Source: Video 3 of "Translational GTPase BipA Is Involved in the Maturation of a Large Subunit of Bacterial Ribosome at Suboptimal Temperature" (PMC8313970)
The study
The authors delete the bipA gene in E. coli K12 (BW25113), put back normal or mutant BipA on a plasmid, or also delete rluC, and compare growth, spreading in soft agar, ribosome profiles and protein levels at suboptimal temperature.

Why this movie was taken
Rings on soft agar can reflect growth as well as swimming, so cells were also viewed directly in liquid. This movie should show the bipA deletion strain carrying plasmid pCA24N-BipA, which supplies normal BipA. The other movies show wild type, the bipA deletion, and the rluC bipA double deletion. An overnight culture was diluted to OD600 = 0.1, with 100 µl per well, and viewed by inverted microscopy. Single greyscale panel; no fluorescent marker is mentioned. No clock or scale bar is visible; frame interval, magnification and temperature during filming are not given. Many frames in the file are repeats (about 21 distinct of 146).

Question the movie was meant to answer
Do cells of this strain swim in liquid medium, and how do individual cells behave?

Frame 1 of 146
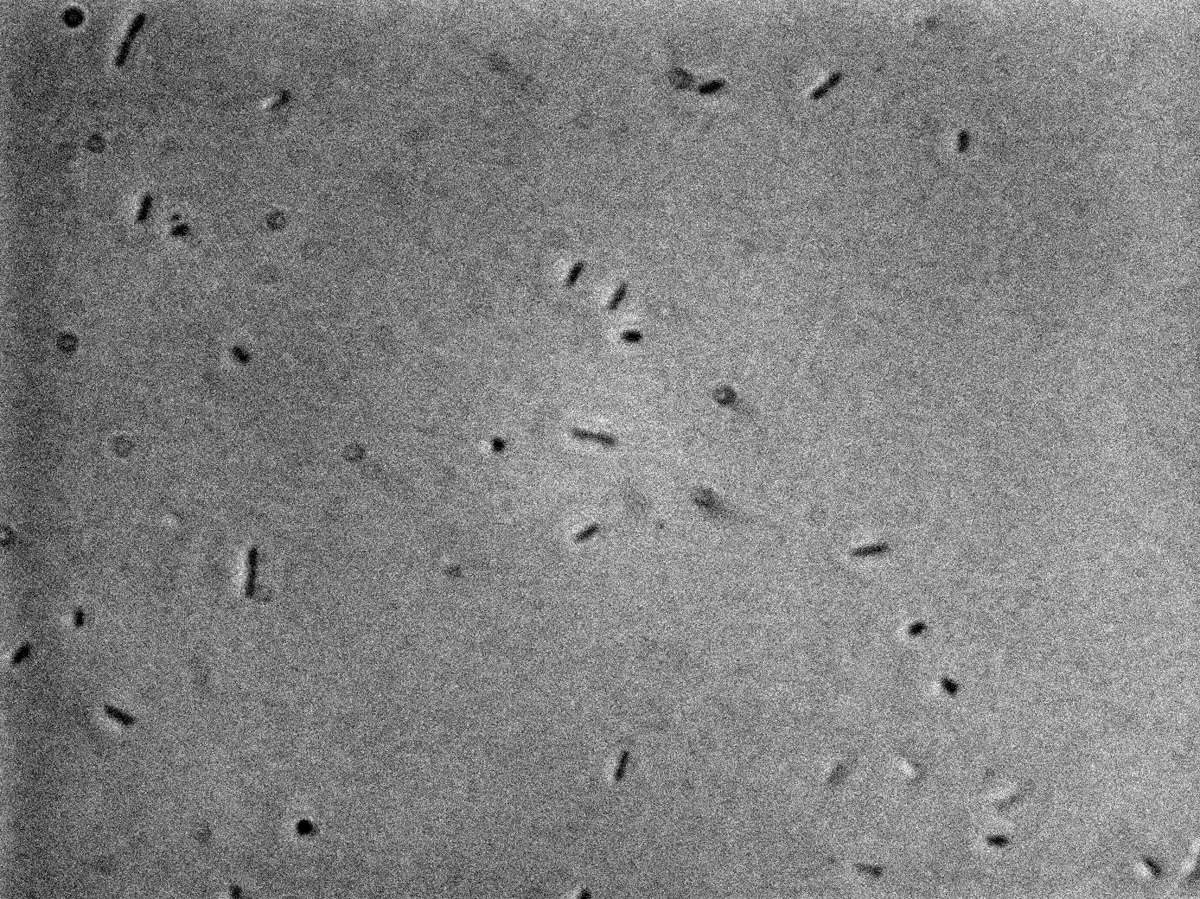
These are individual E. coli cells, rods suspended in liquid and, by the file's number, bipA-deleted cells supplied with normal BipA from a plasmid. BipA is a ribosome-binding GTPase linked in other work to assembly of the large ribosomal subunit, and to growth and motility, at low temperature (PMC6962249), so losing it could alter many proteins, including those of the flagella. In motile E. coli, several flagellar motors driven by proton flow turn helical filaments. Counterclockwise rotation bundles them and pushes the cell in a run, while clockwise rotation loosens the bundle and the cell tumbles to a new heading. The filaments are too thin to see here, so swimming must be judged from how cell bodies move, and told apart from Brownian jiggling and drift.

At the start the cells are sparse, mostly single, and point in many directions, with no sign of clumping. Short rods lie beside others about twice as long, which are probably nearer division. Most compact dark dots are probably rods seen end-on, and a few pale, blurred rods near the lower far corner are probably cells above or below focus, so the population occupies some depth. The faint rings and the smears with tails are not cells: the same marks sit at the same places in the companion movies of other strains, so they belong to the optics. One frame cannot show which cells swim.

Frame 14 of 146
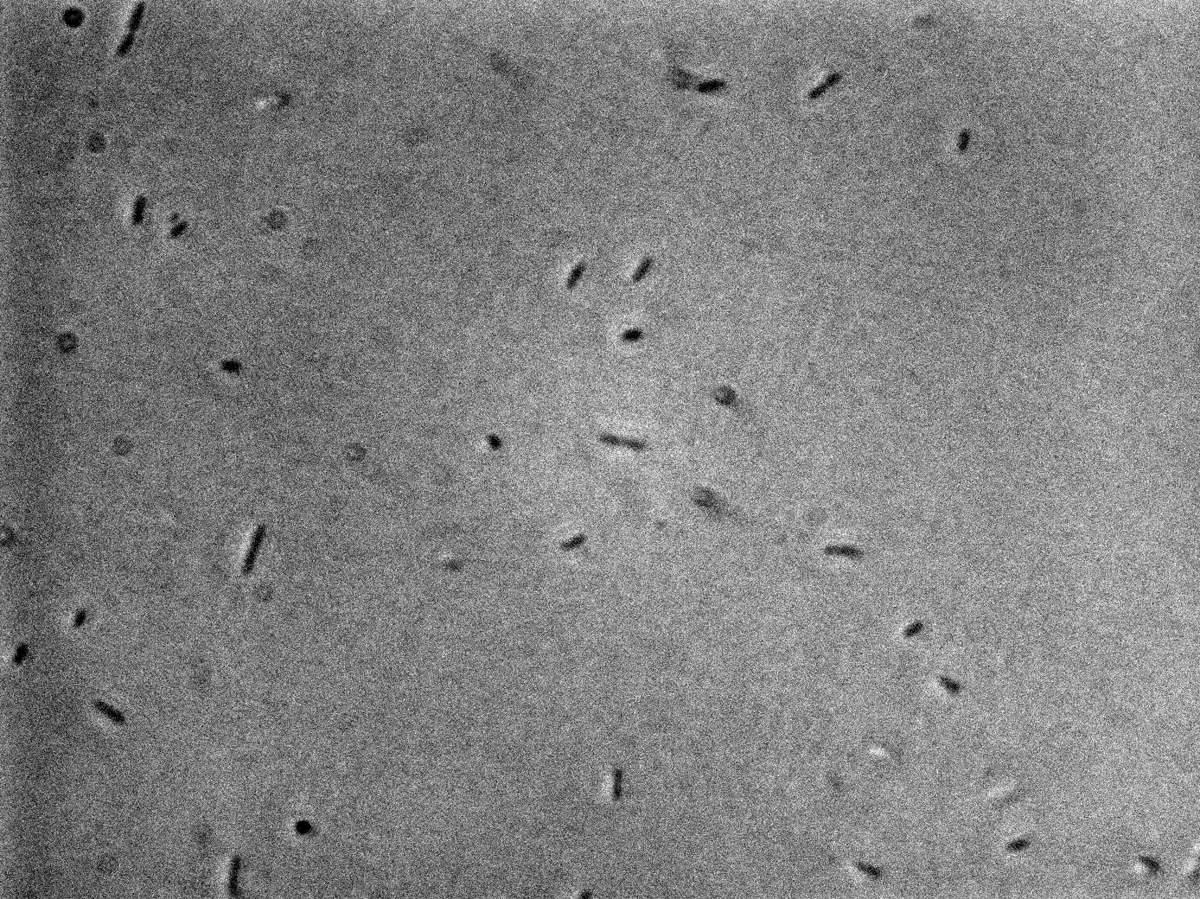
Some of these cells are probably swimming, because they advance along their own long axes in different directions while neighbours stay put, which bulk flow could not do. Near the centre, one long rod moves a little over half a body length toward its leading pole, a shorter rod above it moves obliquely by rather more than one of its own lengths, and a third rod to one side travels the opposite way. Each keeps its heading over both short steps, as expected if a flagellar bundle pushes from behind. Two steps are few, though, and rods also diffuse more easily lengthwise, so Brownian motion is not excluded.

Other cells only rock or turn on the spot, consistent with Brownian rotation, weak motor activity or attachment to the glass, and several do not move. A long rod at the edge now shows a kinked waist, probably a division site. The rings and tailed smears stay exactly in place, as marks in the optics should, so they are not counted among the non-swimming cells.

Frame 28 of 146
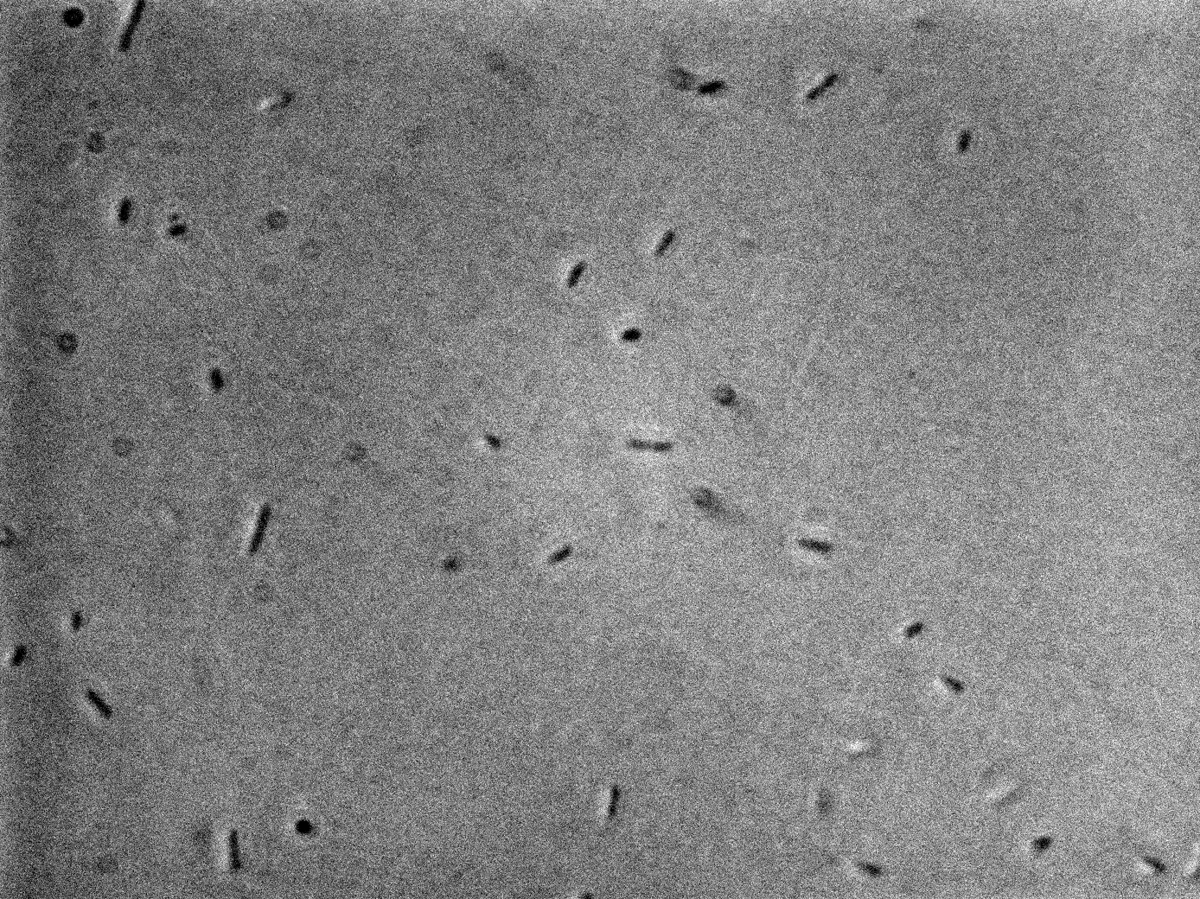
Directed swimming is now the better explanation for a few of these cells, because the same three rods keep their headings. The long central rod and the shorter one above it again advance lengthwise by about half and one body length, while the third continues the opposite way. Brownian steps should reverse often, whereas a flagellar bundle kept together by counterclockwise rotation would give this persistence. Another long rod, off to one side, also slides forward along its axis. With no clock, their speed is unknown.

Other cells change heading: one short rod near the lower edge swings sharply, then swings back as it shifts sideways. That could be a tumble or rotational diffusion. Several neighbours stay fixed, probably stuck to the glass or with inactive motors, so motility is mixed.

The kinked rod at the edge straightens, so its bend is reversible, as if two unseparated daughters flex at a septum; a roll about its long axis could also hide the bend.

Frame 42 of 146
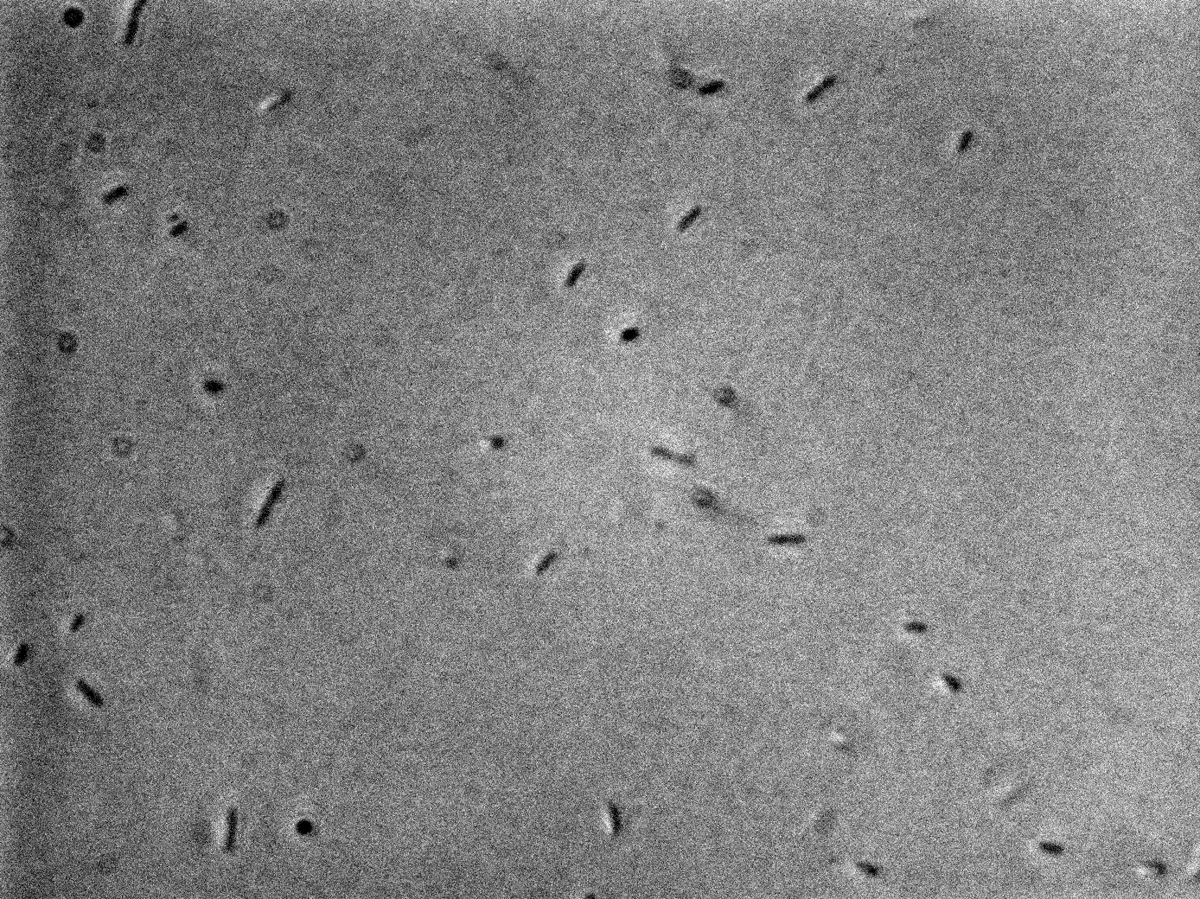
The three tracked cells keep running: the central long rod again advances by about half a body length, the shorter rod above it by about one, and the third the opposite way by nearly one. Each gains ground in both steps, so persistent propulsion, probably by a flagellar bundle, remains the best explanation. The bodies of the central rod and the third turn only about 10 to 15 degrees, in opposite senses. Turns this small over two steps fit rotational diffusion, but they are too brief to show whether the cells also circle steadily along a glass surface.

The long rod beyond them also continues along its axis, and two or three others slide lengthwise more modestly. By contrast, a short rod on the far side swings through more than half a right angle, then shifts sideways. No run follows, so Brownian buffeting fits at least as well as a tumble. Several neighbours remain in place.

The central swimmer has a faint waist, probably a forming septum, which would mean cells can swim while dividing.

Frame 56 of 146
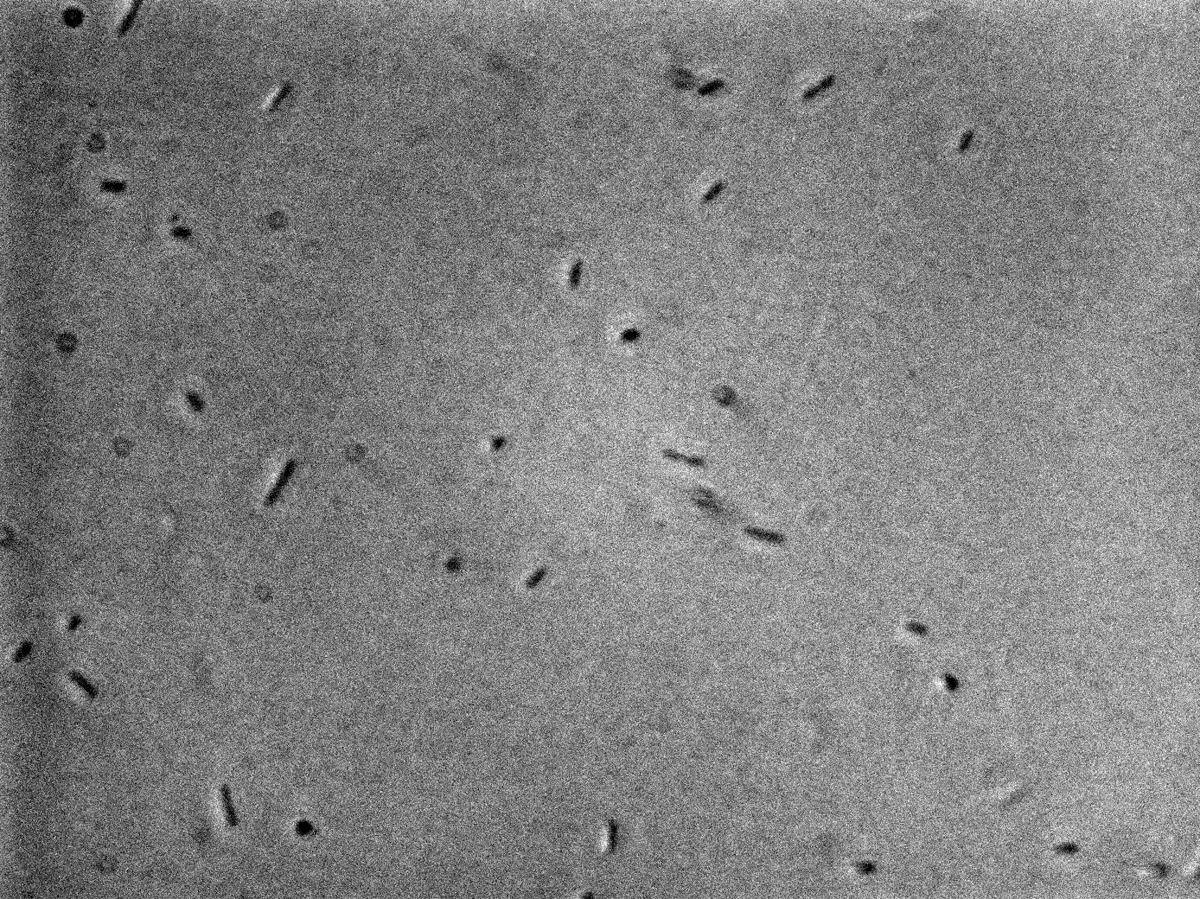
The cells still show two behaviours: steady forward runs in some and turning with little progress in others. The short rod above the centre advances by similar steps in one direction, gaining slightly over a body length, while two long rods farther to the side each slide about half a length along their axes. A flagellar bundle pushing from behind still explains this best.

The waisted central rod is less regular. It swings by roughly a third of a right angle, swings back and gains only about a quarter of a length. A brief, incomplete tumble could do this, with one or a few motors reversing and the bundle re-forming, but rotational buffeting is as likely. The long rod below it continues the opposite way, turning slightly.

Two faint cells vanish from focus while a dim dot sharpens, so some of the smears were cells moving in depth, by swimming or diffusion. Several neighbours stay put.

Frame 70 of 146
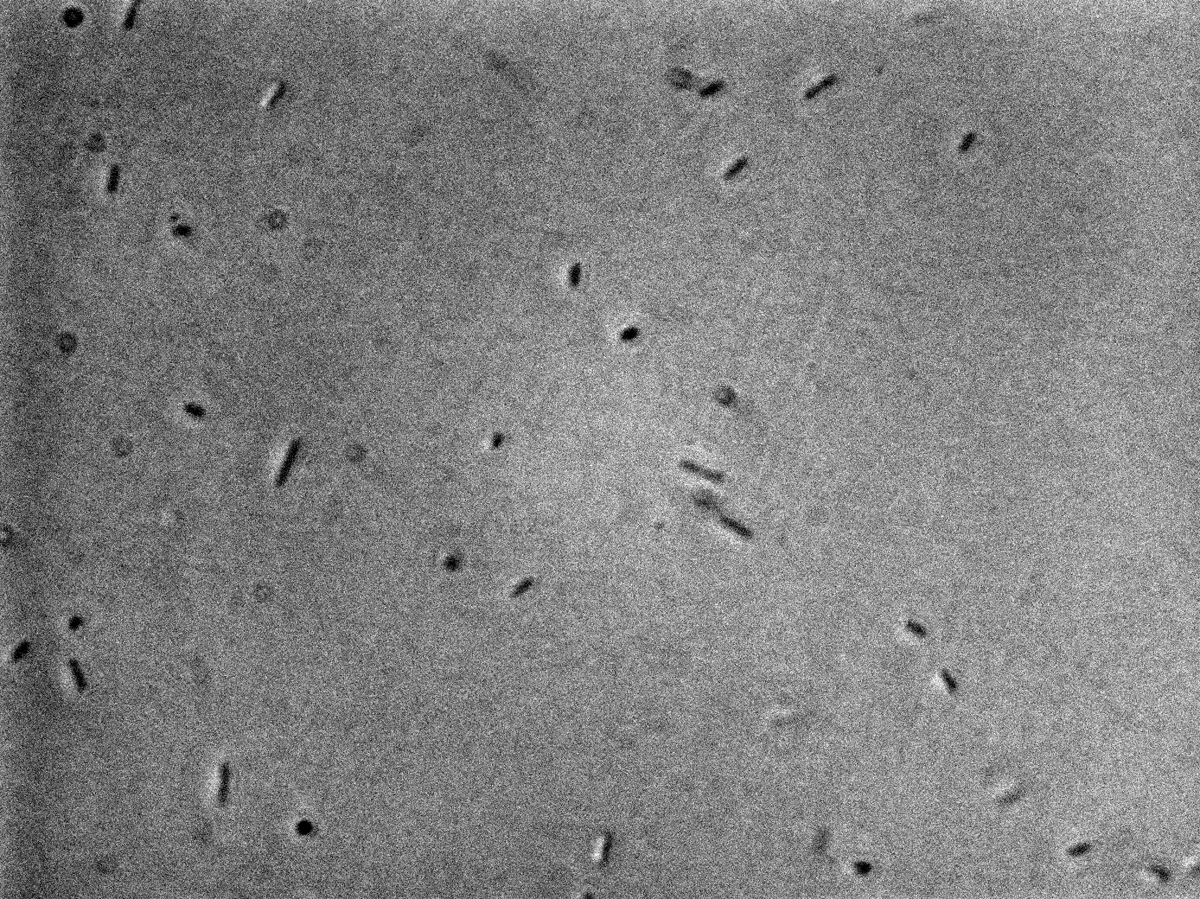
The swimmers keep running, and the waisted central rod recovers: it again advances steadily, by nearly half a body length, so its earlier swing did not end its propulsion. The short rod above gains just over one length, and the long rod below gains about two-thirds the opposite way, coming past the central rod without bulk flow carrying either. These two rods both veer clockwise, while the long rod farther to the side turns a few degrees counterclockwise as it advances. Steady circling near one surface with small random turns added could give this, as could random turning alone.

By contrast, a short rod on the far side turns through roughly a right angle, mostly in the first step, with its centre almost fixed. Brownian rotation, a tumble, or tethering by one flagellum could each do this.

One stubby rod shrinks to a dot and lengthens again at a new angle, while another dot opens into a rod. This supports the earlier reading that some dots are cells tipped end-on. The two faint cells that had faded also come back, one of them farther along the line it was already taking, so it probably kept swimming while out of focus.

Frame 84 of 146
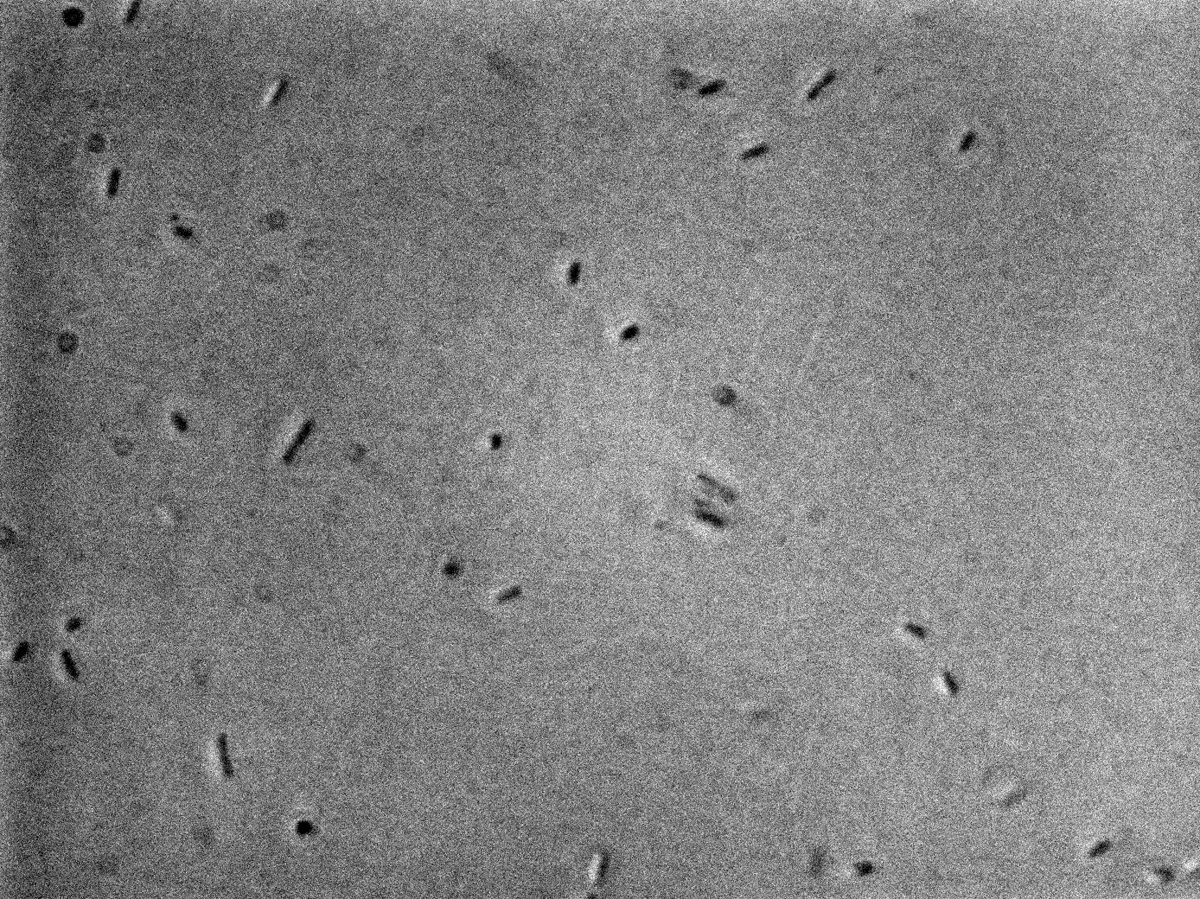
The runs continue, and two swimmers now go past each other. The waisted central rod advances about half a body length and the long rod below it about two-thirds the opposite way, until they lie side by side. Neither stops or is dragged along, which fits separate flagellar bundles. The central rod also blurs, so it is probably moving out of the focal plane, and the pair may be at different depths.

The short rod above gains nearly one length but takes a smaller second step as it turns, so its thrust or heading is probably less steady than before. Two long rods farther to the side each advance about half a length, one veering clockwise and the other counterclockwise.

A short rod near the lower far corner gains most of a length while swinging back and forth. That could be wobble from an off-axis bundle or Brownian buffeting. Many neighbours barely move, so motility remains mixed.

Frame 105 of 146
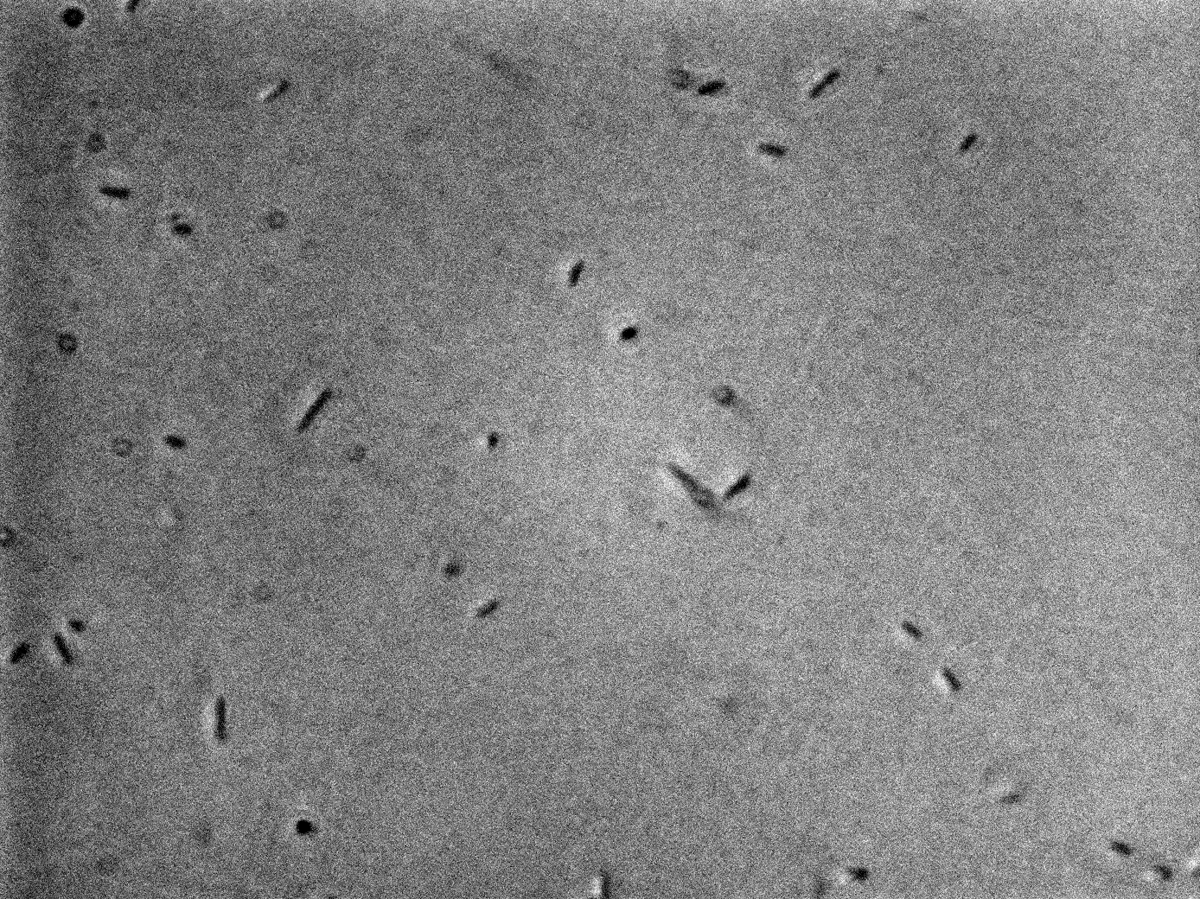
Two swimmers lose their runs, in different ways. The waisted central rod is stopped at its front: its leading pole stays almost fixed while the rear sweeps clockwise by about 105 degrees, in three steps of the same sense. A pole or flagellum caught on the glass, with motors still driving the body, fits best. A push from the neighbour beside it could add to the turn, and Brownian swinging is less likely because no step reverses. A free tumble would not pin one pole. The body looks shorter at the end, so its free end is probably tipping out of the plane. The neighbour keeps its length and its heading, gaining over one length the opposite way. It only looks longer where it crosses a fixed mark in the optics, so it has not joined another cell.

The short rod above the centre, a steady runner until recently, slows step by step to under a third of its former stride as its body swings, finally turning clockwise by about 50 degrees. A tumble could do this, as motors reverse and the bundle loosens; a motor pause with Brownian rotation is also possible.

The two long rods to the side each slide about three-quarters of a length or more, and a short rod below the centre gains nearly one, so propulsion elsewhere is unaffected. A short rod on the far side turns about a right angle in place, as Brownian rotation or tethering could allow.

